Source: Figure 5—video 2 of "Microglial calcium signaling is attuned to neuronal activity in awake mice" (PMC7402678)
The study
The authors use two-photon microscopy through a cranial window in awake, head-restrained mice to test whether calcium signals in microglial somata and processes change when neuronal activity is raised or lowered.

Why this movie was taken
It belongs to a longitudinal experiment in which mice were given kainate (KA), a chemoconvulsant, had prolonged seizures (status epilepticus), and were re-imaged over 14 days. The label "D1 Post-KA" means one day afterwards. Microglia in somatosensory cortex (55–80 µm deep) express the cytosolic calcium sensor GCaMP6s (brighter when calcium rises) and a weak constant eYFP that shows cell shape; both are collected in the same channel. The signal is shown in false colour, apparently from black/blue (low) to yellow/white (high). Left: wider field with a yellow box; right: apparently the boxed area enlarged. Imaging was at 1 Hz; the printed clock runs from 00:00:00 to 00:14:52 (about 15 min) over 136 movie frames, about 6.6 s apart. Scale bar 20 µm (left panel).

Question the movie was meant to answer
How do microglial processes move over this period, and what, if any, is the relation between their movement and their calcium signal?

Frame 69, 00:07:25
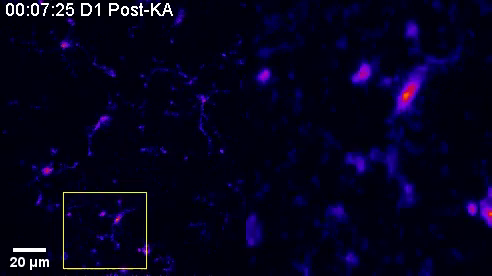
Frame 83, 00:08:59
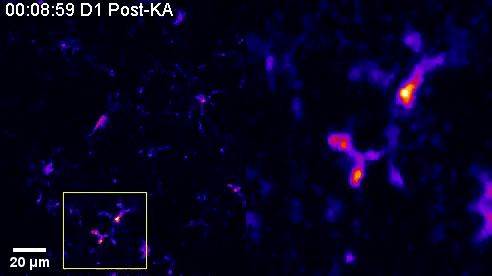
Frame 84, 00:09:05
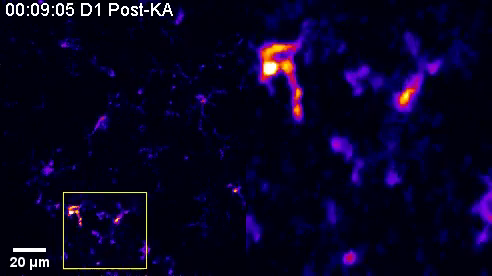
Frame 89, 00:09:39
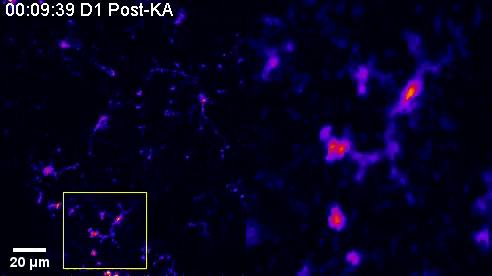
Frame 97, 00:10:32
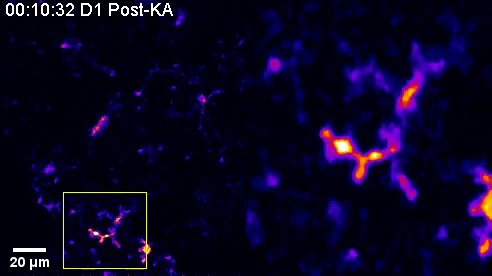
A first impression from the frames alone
A process pointing away from the focus seems to draw in toward the soma as the processes facing the focus extend. Seen: a clear streak beyond the soma holds its place until about 6:39. It then lies progressively nearer the soma (7:25, 8:25, 9:12, 10:05), by roughly 4–5 µm, and is no longer distinct by about 10:52–11:39. It shows no large calcium transient. The notes follow only the extending side. Inference: the cell may be polarising, retracting an opposed process while investing membrane and cytoskeleton toward the focus, and this retraction can proceed at low calcium. A slow tilt or focus change is the main alternative.

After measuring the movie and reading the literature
Microglial arm facing away from focus pulls in
In one mouse-brain microglial cell, one of two arms pointing away from a gathering point was drawn back toward the cell body at about 1.5 µm per minute without a large calcium burst, a withdrawal that the source paper already plots.

A microglial cell lies beside a spot on which many processes converge, a day after kainate seizures. The first reader noticed that an arm on its far side seems to be drawn in as the near arms grow.

What limits the claim comes first. One process in one cell was tracked. No z-stack exists, so bending out of the plane is not excluded. A count across cells does not support a rule: of three cells within about 50 µm of the focus, only the boxed one lost net area on its away side, and the lower-right cell clearly gained there. Three farther cells lost away-side area too, so such loss is not special to cells next to the focus. In the boxed cell, one of two away-facing arms withdrew in the stated frames.

The withdrawal itself is real. A kymograph shows the arm running off the panel until about frame 56-60, then its free end moving steadily toward the soma at about 1.5 µm/min over frames 61-96, about 8 µm in all. The bright tip itself travels 4-5 µm, so this is not fading. Lateral drift is below 0.2 µm, and the neighbouring NE arm shows no inward trend during the same frames. The NE arm is not a perfect control: from frame 103 it dims and its thresholded end shifts inward, and one distant reference blob falls about 13%.

There is no large calcium transient in the arm, but its tip brightens about twofold at 5.3-7 min, around onset. GCaMP and eYFP share a channel, so this may be calcium or cytoplasm gathering in the tip.

Retraction is therefore seen; polarisation is untested. The boxed cell's geometry suits it, but growth of the NW arm began minutes before the withdrawal, and ordinary turnover is at least as likely. Movement of membrane or cytoskeleton has no marker behind it.

The event is already in print. Fig 5F of the source paper traces this cell; 'Process 1' is this arm, with retraction start and end over a largely flat calcium trace. Supplement 2 shows the arm red (early only) and the focus side green. The paper reports calcium activity in 38% of retracting against 93% of extending processes. My onset (about 6.5 min) is later than theirs (about 2 min), since they use area and the tip is first off the enlarged panel.

Opposed retraction is described in slices exposed to ATP or amyloid, and the speed is ordinary after kainate (median 1.73 µm/min). Little is left as new. A side point: the traces of Processes 2 and 3 in Fig 5F appear exchanged relative to the drawing.

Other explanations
1. Independent turnover of a process (about 50%). For: n = 1; 1 of 3 near cells; the paper counts 39 retracting processes; ordinary speed. Against: geometry in this cell, and the slice report of opposed retraction.
2. Slow tilt, focus change or out-of-plane bending (about 6%). For: single plane; NE arm dims after frame 103 and the top-right blob falls about 13%. Against: the tip translates, the NE arm holds during frames 52-102, other structures stay, drift at most 0.15 µm.
3. Calcium decline mistaken for retraction (about 3%). Against: the bright peak itself moves 4-5 µm, and the tip brightens before shortening.
4. Fragment or neighbour moving past (about 1%). Against: the process joins the soma in frames 23-43 and 79-85.

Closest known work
PMC7402678 (source, opened): same cell and same process, called a retraction with low calcium; direction is not discussed in the passages read.
PMC13296839 (opened; dated 2026): in slices, processes extend toward ATP or amyloid while those facing away retract into the soma on a similar timescale, described by its authors as their 'more novel' observation. Same geometry; differs in being ex vivo with an imposed stimulus and no calcium in the passages read.
PMC4634193 (opened): retraction speeds after kainate in slices, median 1.73 µm/min; not an opposed-side analysis.
PMC4424843 (opened) and PMC10929239 (opened): responses to laser injury or ATP; opposed retraction not found in the passages read.
Left as new: only a tip track with speed (1 process) and the tip brightening; both minor.

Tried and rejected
A general polarisation rule was tested by counting lost and gained area by direction: net away-side loss in 1 of 3 cells within 50 µm. The count is crude, since sectors mix calcium brightening and neighbouring cells. Among the three farther cells (76-121 µm) away-side loss also exceeded gain (20/11, 29/11, 58/21 px), which does not single out cells next to the focus. Fading in place, lateral drift, repeated frames and loss of focus were disfavoured. The colour-to-value inversion has sizeable residuals in bright pixels, so values are ordinal; summed RGB gives a similar track. Overlays of three other movies gave no scorable case.

